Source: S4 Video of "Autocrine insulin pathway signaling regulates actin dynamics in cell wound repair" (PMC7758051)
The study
The authors use a laser to wound the surface of living early Drosophila embryos (nuclear cycle 4-6, a syncytium, so effectively one large cell), film the repair, and test which genes take part. Candidates came from a microarray comparison of wounded and unwounded embryos.

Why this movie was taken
It shows seven candidate genes, each knocked down by RNAi in the female germline. Panels: A CG31075, B GstD1, C dhd, D exu, E CG4960, F GstD2, G CG1598 (printed CG1589 in the frame). There is no control panel. Grey signal is sGMCA, a GFP actin reporter. Images are confocal xy projections. The plot under each panel is smoothed fluorescence (arbitrary units) averaged over a 10-pixel-wide strip across the wound area; left to right is top to bottom of the image, and the grey band is the 95% CI. The first frame is unwounded (UW); later frames carry seconds after wounding, to 1800 s. By the methods, frames are 30 s apart for 15 min, then 60 s. The targeted area was about 16 µm across; no scale bar.

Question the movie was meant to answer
How does actin behave at and around the wound over time in each knockdown, and does it differ between genes?

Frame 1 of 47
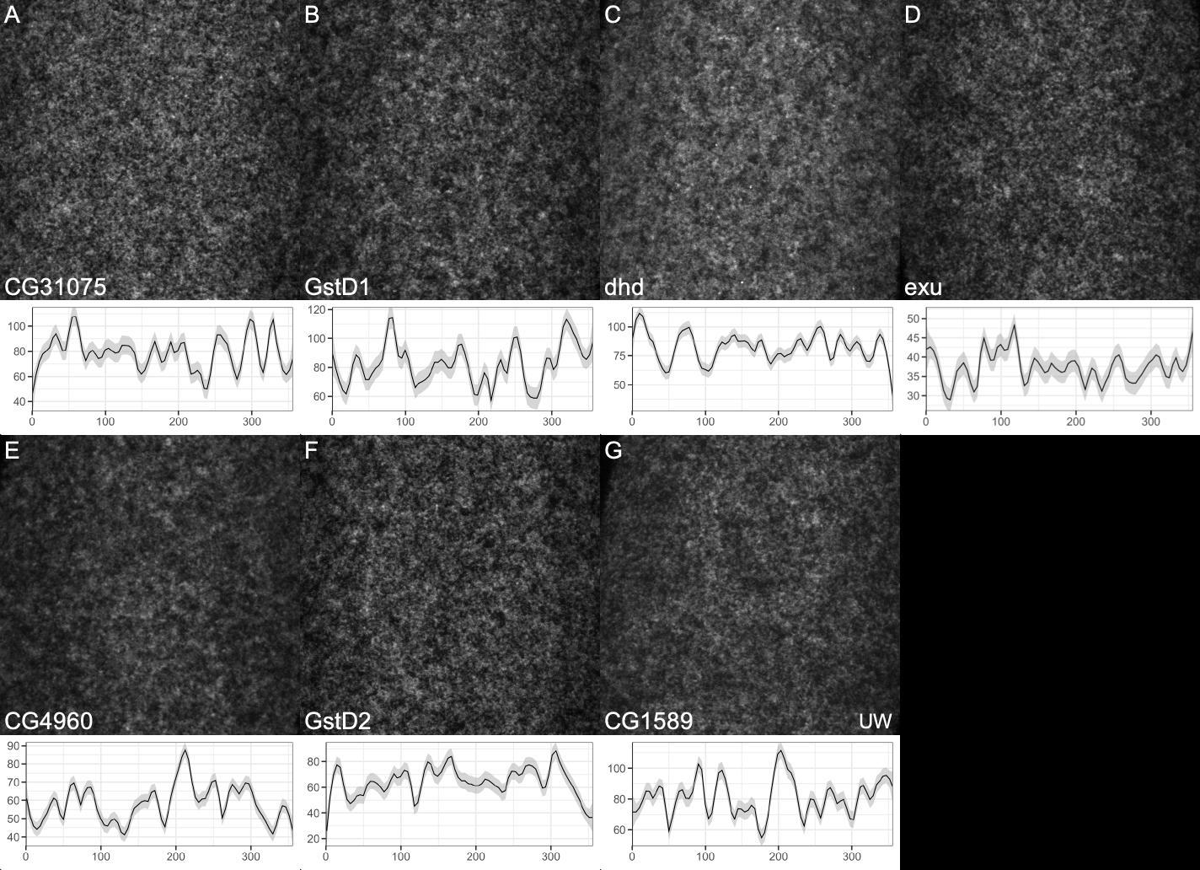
Each panel shows the cortex of a living syncytial embryo, in which many nuclei share one cytoplasm beneath a single plasma membrane, so a laser hole is a wound to one giant cell. The membrane rests on a thin actin network, which sGMCA reports by binding filamentous actin through moesin's actin-binding domain. In normal embryos, other work shows that calcium entry and vesicle fusion help reseal the membrane, while Rho-family GTPases organise actin and myosin II into a ring that draws the wound shut before the cortex is rebuilt. RNAi in the mother's germline depletes what she loads into the egg, so the experiment asks whether each product, such as the thioredoxin Dhd, the glutathione transferases GstD1 and GstD2, or the mRNA-localisation factor Exu, is needed for that actin response.

The cortex is still intact. All seven embryos carry a fine, speckled actin mesh with no hole, ring or local enrichment, and the profiles fluctuate without a paired-peak wound signature. None of the knockdowns has therefore grossly stripped cortical actin. The exu embryo reads lowest (about 30–48 units, versus roughly 50–110 in most others), but reporter level or imaging could explain this, so each embryo is best judged against its own baseline.

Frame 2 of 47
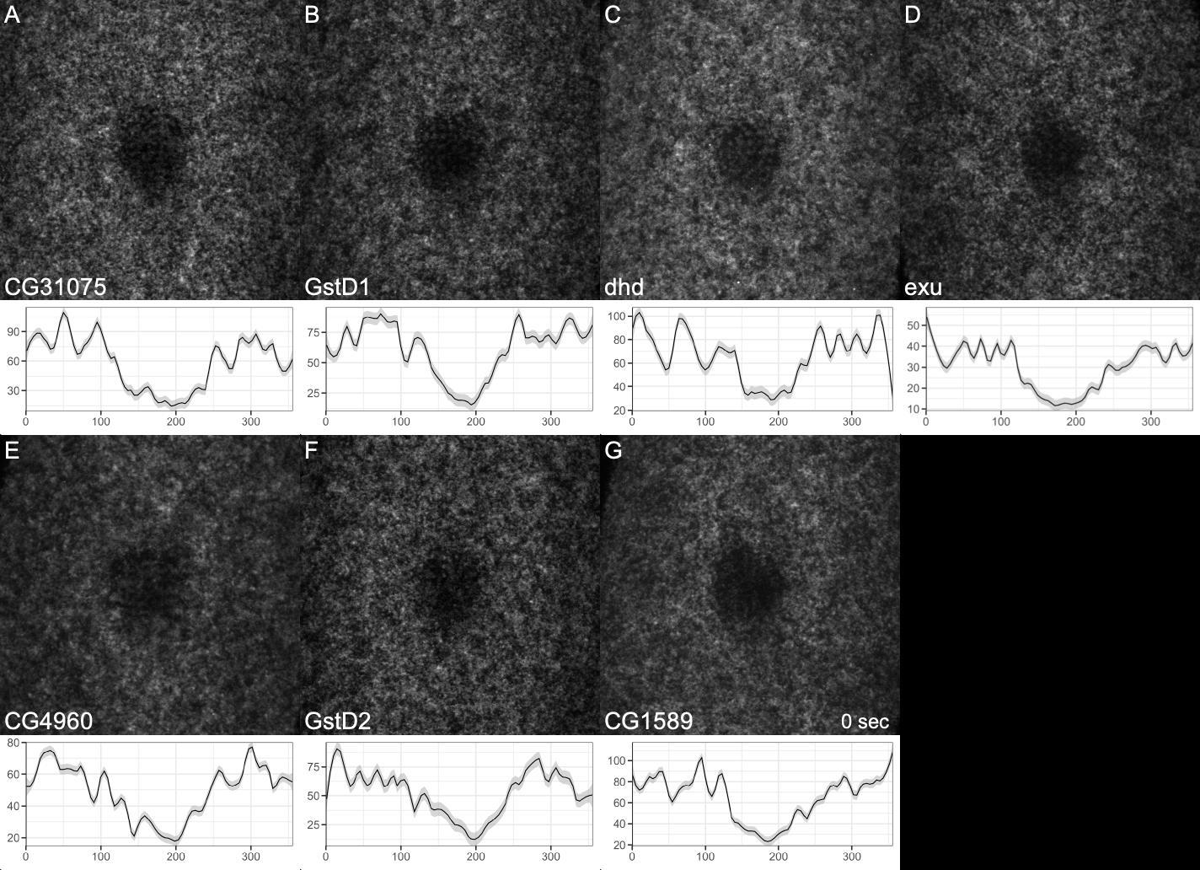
The laser has just removed a disc of cortex from each embryo, and none has yet assembled a repair structure. The sGMCA signal in the target zone falls to roughly 12–30 units in all seven, about 15–40% of the surrounding level, consistent with loss of the actin mesh along with the membrane it supports. Bleaching of GFP by the laser could deepen that loss.

The cortex just outside keeps its speckled texture and near-baseline intensity, so the damage is local and the wider network has not collapsed. No profile has paired peaks at the wound edge: actin simply rises from the hole to the ordinary cortex, without a ring. That fits a recruitment step still to come, probably while calcium entry and membrane resealing are starting, neither of which sGMCA reports.

The wounds are of similar size, giving the knockdowns comparable starting points. The somewhat higher floor in the dhd embryo (about 30 units) more likely reflects variable ablation or out-of-focus signal than a phenotype.

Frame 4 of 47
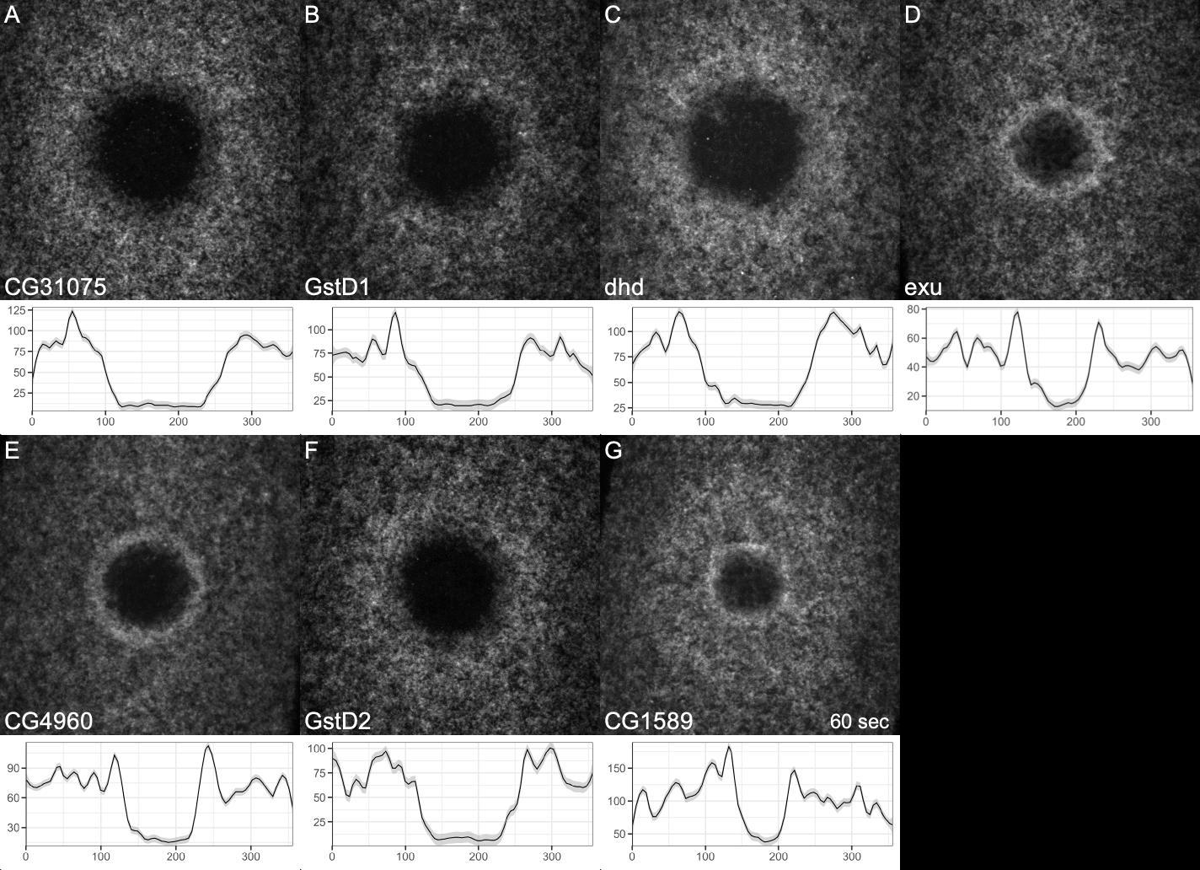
The seven embryos have diverged: some cortices are still retracting from the hole, while others are already gathering actin at its edge. The CG31075, GstD1, dhd and GstD2 wounds widen through 30 and 60 s, most strongly in CG31075 and dhd, to roughly one and a half times their initial width. Cortical tension probably pulls the severed network outward. Actin around these four is at most a broad, diffuse halo without a sharp rim.

CG1598 begins rim enrichment by 30 s, and by 60 s exu, CG4960 and CG1598 have narrow paired peaks, about 1.4–1.8 times nearby cortex. These are early actin rings, probably built by local polymerisation and inward flow under Rho-family control; in normal Drosophila embryos the ring assembles in about 30 s (PMC9497110). The exu and CG4960 wounds also recoil, widening by about a quarter or more at 30 s, but both have begun to narrow by 60 s. CG1598 hardly widens and is already smaller than at the start.

Early rings may cut recoil short, but lower tension or milder ablation could also limit expansion. With one embryo each and no control panel, these differences cannot yet be called gene effects.

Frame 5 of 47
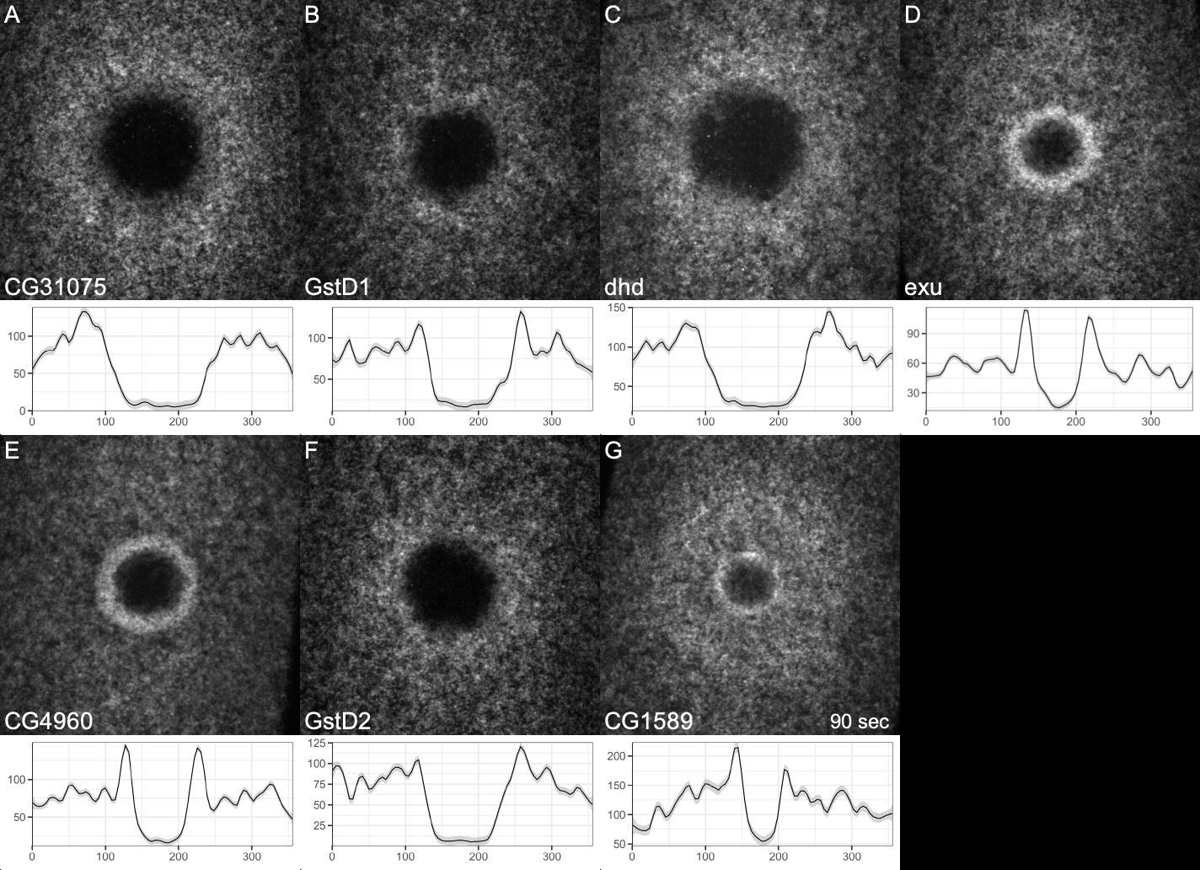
The three early responders are now closing their wounds: actin intensifies in the ring as the ring moves inward. Between 60 and 90 s, the distance between the paired peaks falls by about a fifth in exu, CG4960 and CG1598. Their peaks rise to roughly twice nearby cortex in exu and CG4960, but only about 1.3–1.5 times in CG1598, whose ring is thinner. Simple compaction of existing filaments could contribute, but new assembly and inward cortical flow probably add actin too, with myosin II a likely source of tension, unseen here. The cortex well outside the wound has also brightened by 20–45% since wounding in every embryo but GstD1, which fits actin being mobilised over a wide area, although more cortex coming into focus could look similar.

In the other four, recoil has given way to closure. GstD1 narrows most, by about a quarter, and gains rim peaks, though its ring is still patchy. CG31075 and GstD2 each narrow by about 15% with only a broad halo and no sharp rim, so inward movement can begin before a compact ring is visible. The dhd wound narrows least, by about a tenth. These lags may be delays in actin organisation rather than failures, and larger wounds could account for some of them.

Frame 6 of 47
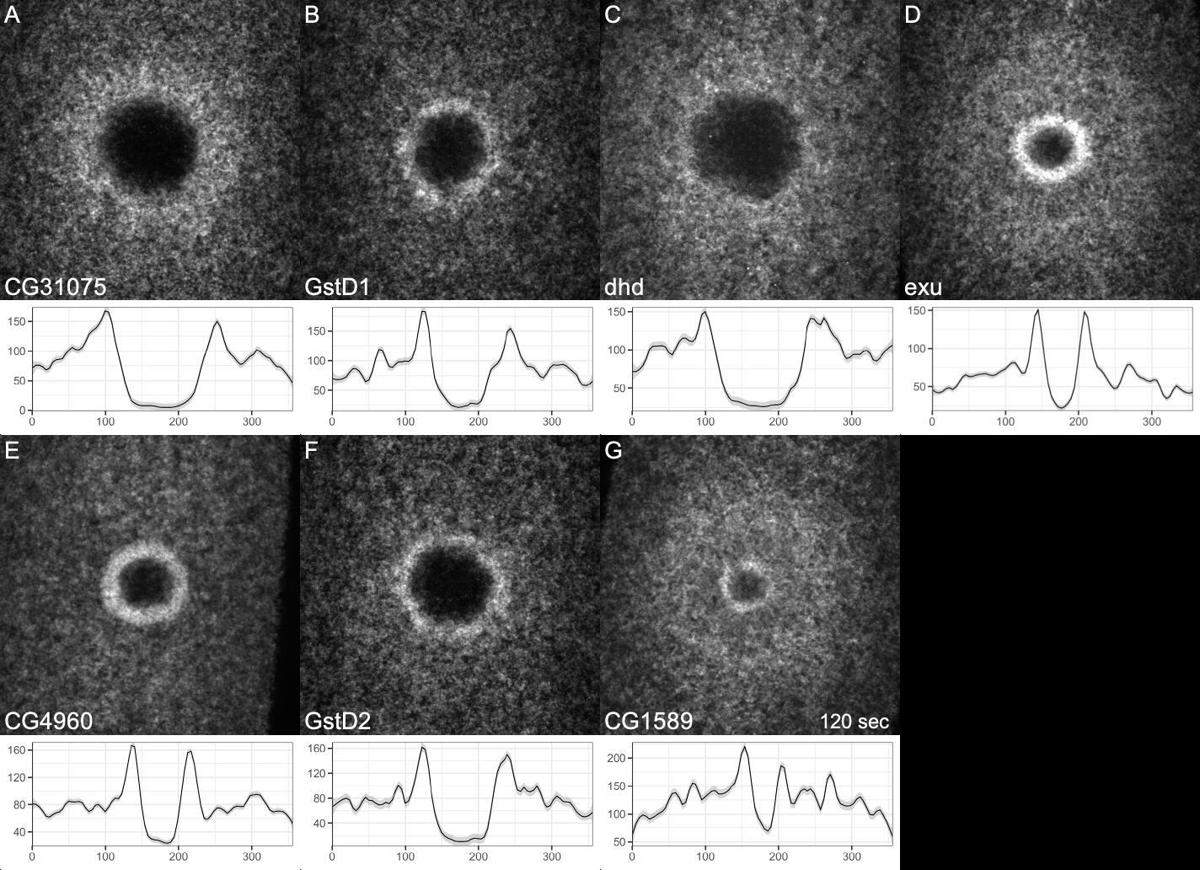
The late responders are now concentrating actin at the wound edge, which supports delayed rather than failed recruitment. GstD1 and GstD2 gain clear, slightly patchy rings, with peaks rising from about 105–130 to 150–185 units, roughly 1.5–2 times nearby cortex. The ring of greatest actin moves inward by about a fifth in both, and their actin-poor centres shrink at least as much, so gathering at the edge and closure proceed together, probably through local assembly plus inward cortical flow. In CG31075, the broad halo tightens toward the hole and now peaks at its margin, but still grades outward into the cortex. The dhd embryo gains modest edge enrichment and has no discrete ring, yet its hole narrows by about 15%, not far behind CG31075.

The exu, CG4960 and CG1598 rings contract by another fifth to quarter. The first two brighten further, whereas CG1598 remains only about 1.3–1.5 times nearby cortex yet closes by a similar fraction. Closure speed therefore does not simply follow ring actin; myosin activity, cortical tension and wound size could also matter.

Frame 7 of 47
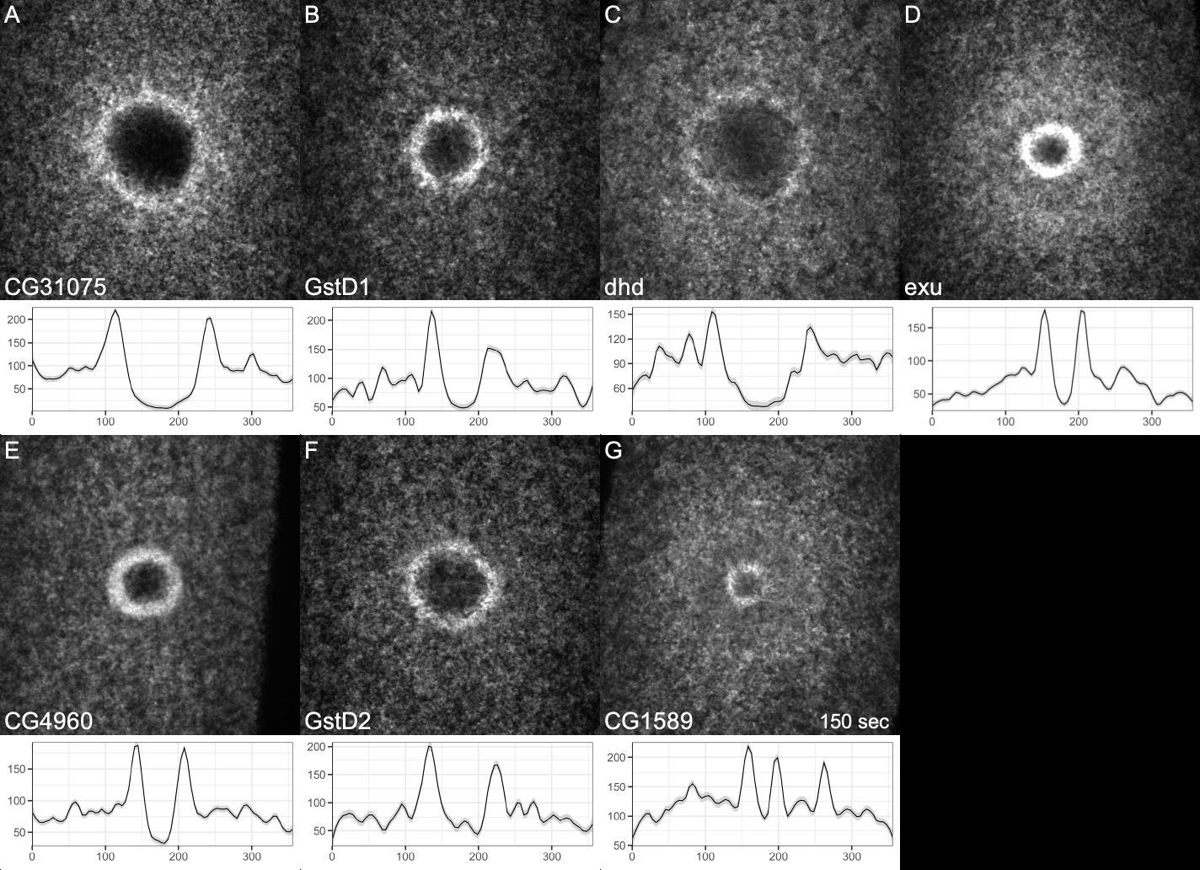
All seven embryos are now drawing their wound edges inward, and the late responders are organising actin into true rings. In CG31075, the halo condenses into a distinct, still irregular ring: its peaks rise from about 150–165 to 205–220 units while the cortex just outside falls to near 100, consistent with inward flow concentrating filaments, probably with new assembly. The dhd embryo shows its first thin, broken rim, but its peaks barely rise, so it remains the weakest organiser.

GstD1 closes fastest, its peak spacing falling by about a third, against roughly a fifth in GstD2, exu, CG4960 and CG1598. A late start therefore need not mean slow contraction.

Actin signal is also returning inside the GstD1 and GstD2 rings, from about 10–20 to 45–50 units or more, while the CG31075 centre stays near 8. This could be early cortex rebuilding beneath resealed membrane, although actin-rich cytoplasm moving into focus could look similar. The smaller holes may also collect blur from their rings.

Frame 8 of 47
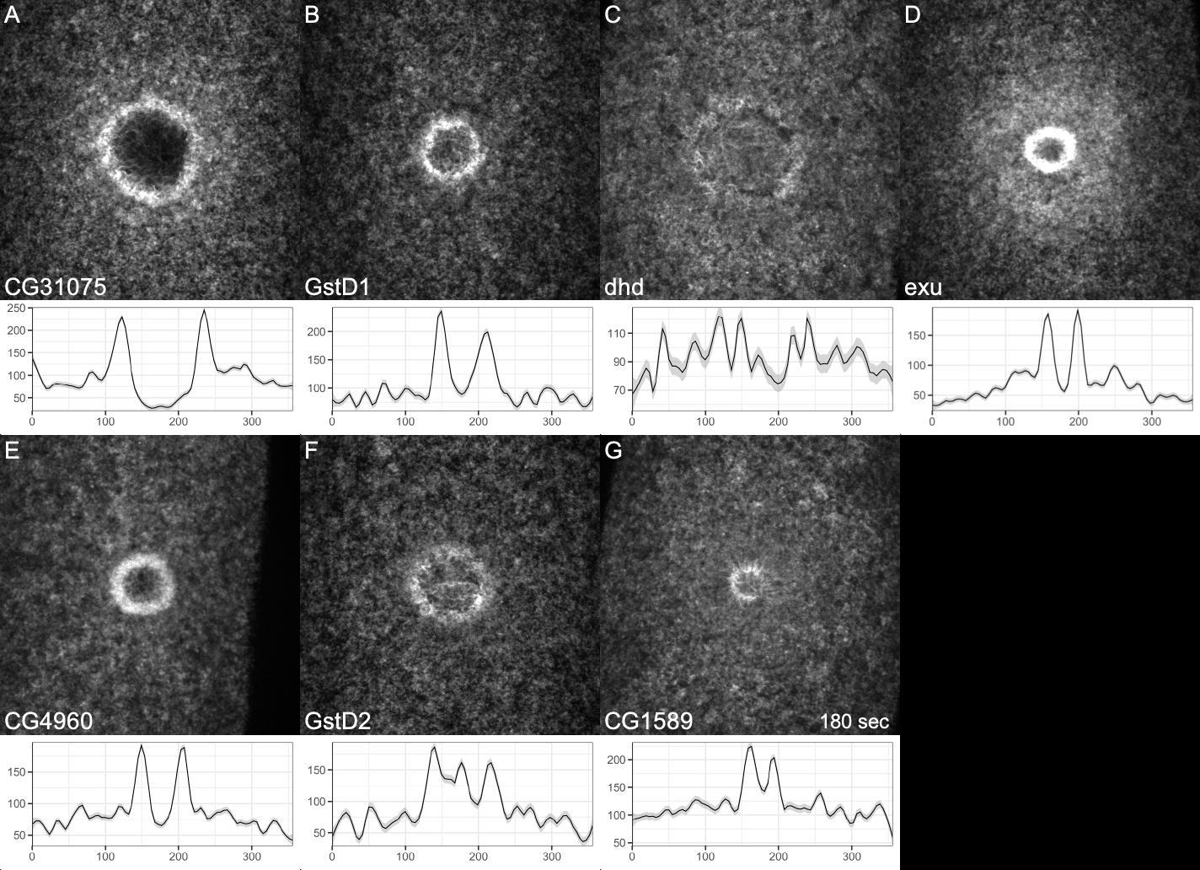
The wound interiors are regaining actin in all seven embryos, but in dhd this happens without matching ring contraction. Within 30 s, its centre rises from about 40 to 75–90 units, close to the surrounding cortex. Its rim stays wide and broken, and the edge peaks fall from about 135–150 to 120. The dhd embryo therefore appears to fill the gap rather than draw it shut, probably by assembling actin under resealed membrane. Such sudden filling could also be wound floor or actin-rich cytoplasm moving into focus, so it does not prove that a cortex has been rebuilt.

GstD2 forms a fibrous actin patch inside its ring, which weakens slightly yet still narrows by about 15%. Infilling and contraction can thus overlap.

The other rings tighten by roughly 10–20%. In CG31075 and GstD1 they also strengthen and become more continuous, supporting delayed ring organisation. CG31075 keeps the emptiest centre, near 27 units.

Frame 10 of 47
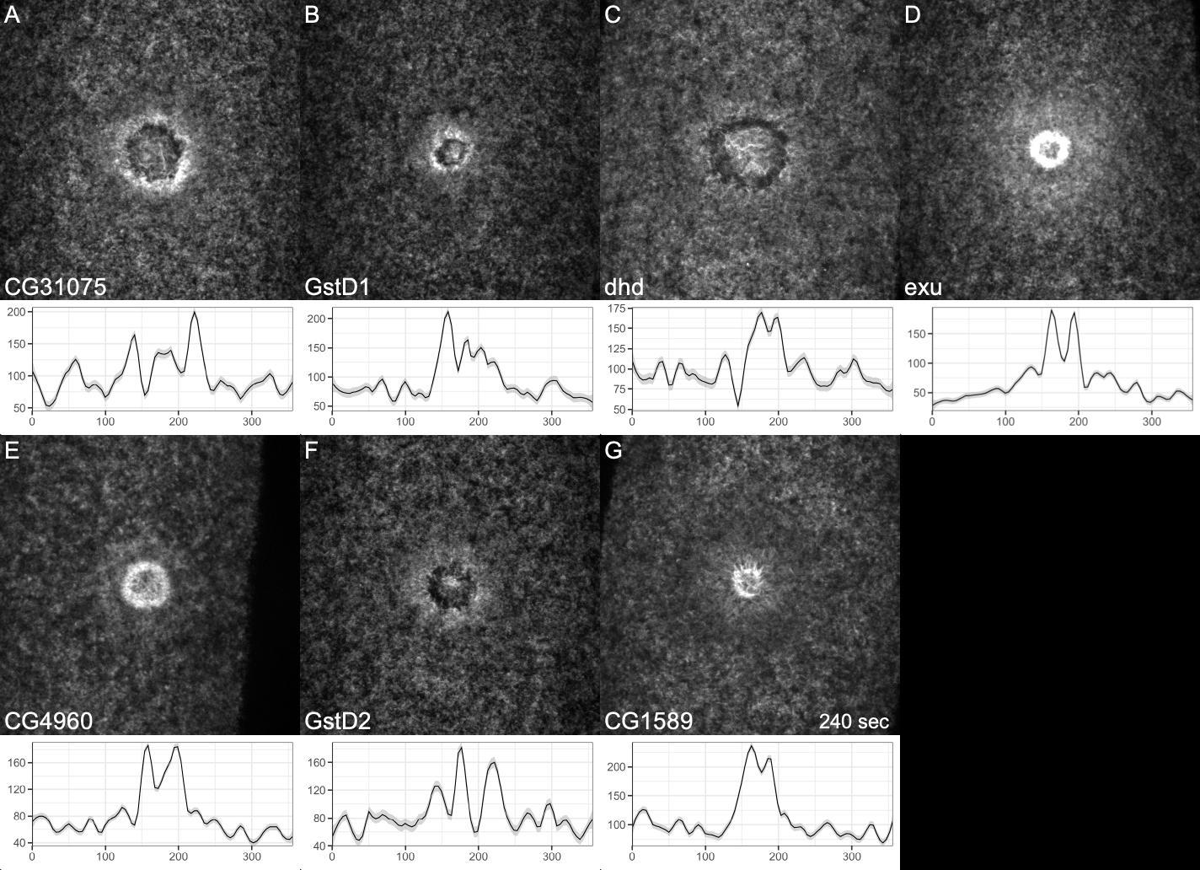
The seven repairs are splitting into two modes: exu, CG4960 and CG1598 keep compact contracting rings, while CG31075, GstD1, dhd and GstD2 build actin inside the wound as their rims weaken or stay poor. In the first group peak spacing falls by about a quarter to a third while peaks hold or rise slightly. The short radial spikes on CG1598's ring have become longer and brighter, perhaps bundles or cortex puckered by tension.

CG31075 changes most: its centre climbs from about 27 to 135 units as a fibrous patch appears, while its ring narrows by over a quarter and its peaks drop. In dhd the infill reaches about 170 units and separates from the cortex across an actin-poor annulus. Similar gaps in the other three suggest the patch contracts away from the rim, although membrane folding out of focus could look alike. The infill is fibrous, which makes assembled filaments more likely than passing cytoplasm, but it need not last: GstD2's patch peaks at 210 s and has already lost about a third of its brightness by 240 s. GstD2 also loses its ring into a diffuse halo, with peak spacing nearly unchanged, so its contractile drive may be failing.

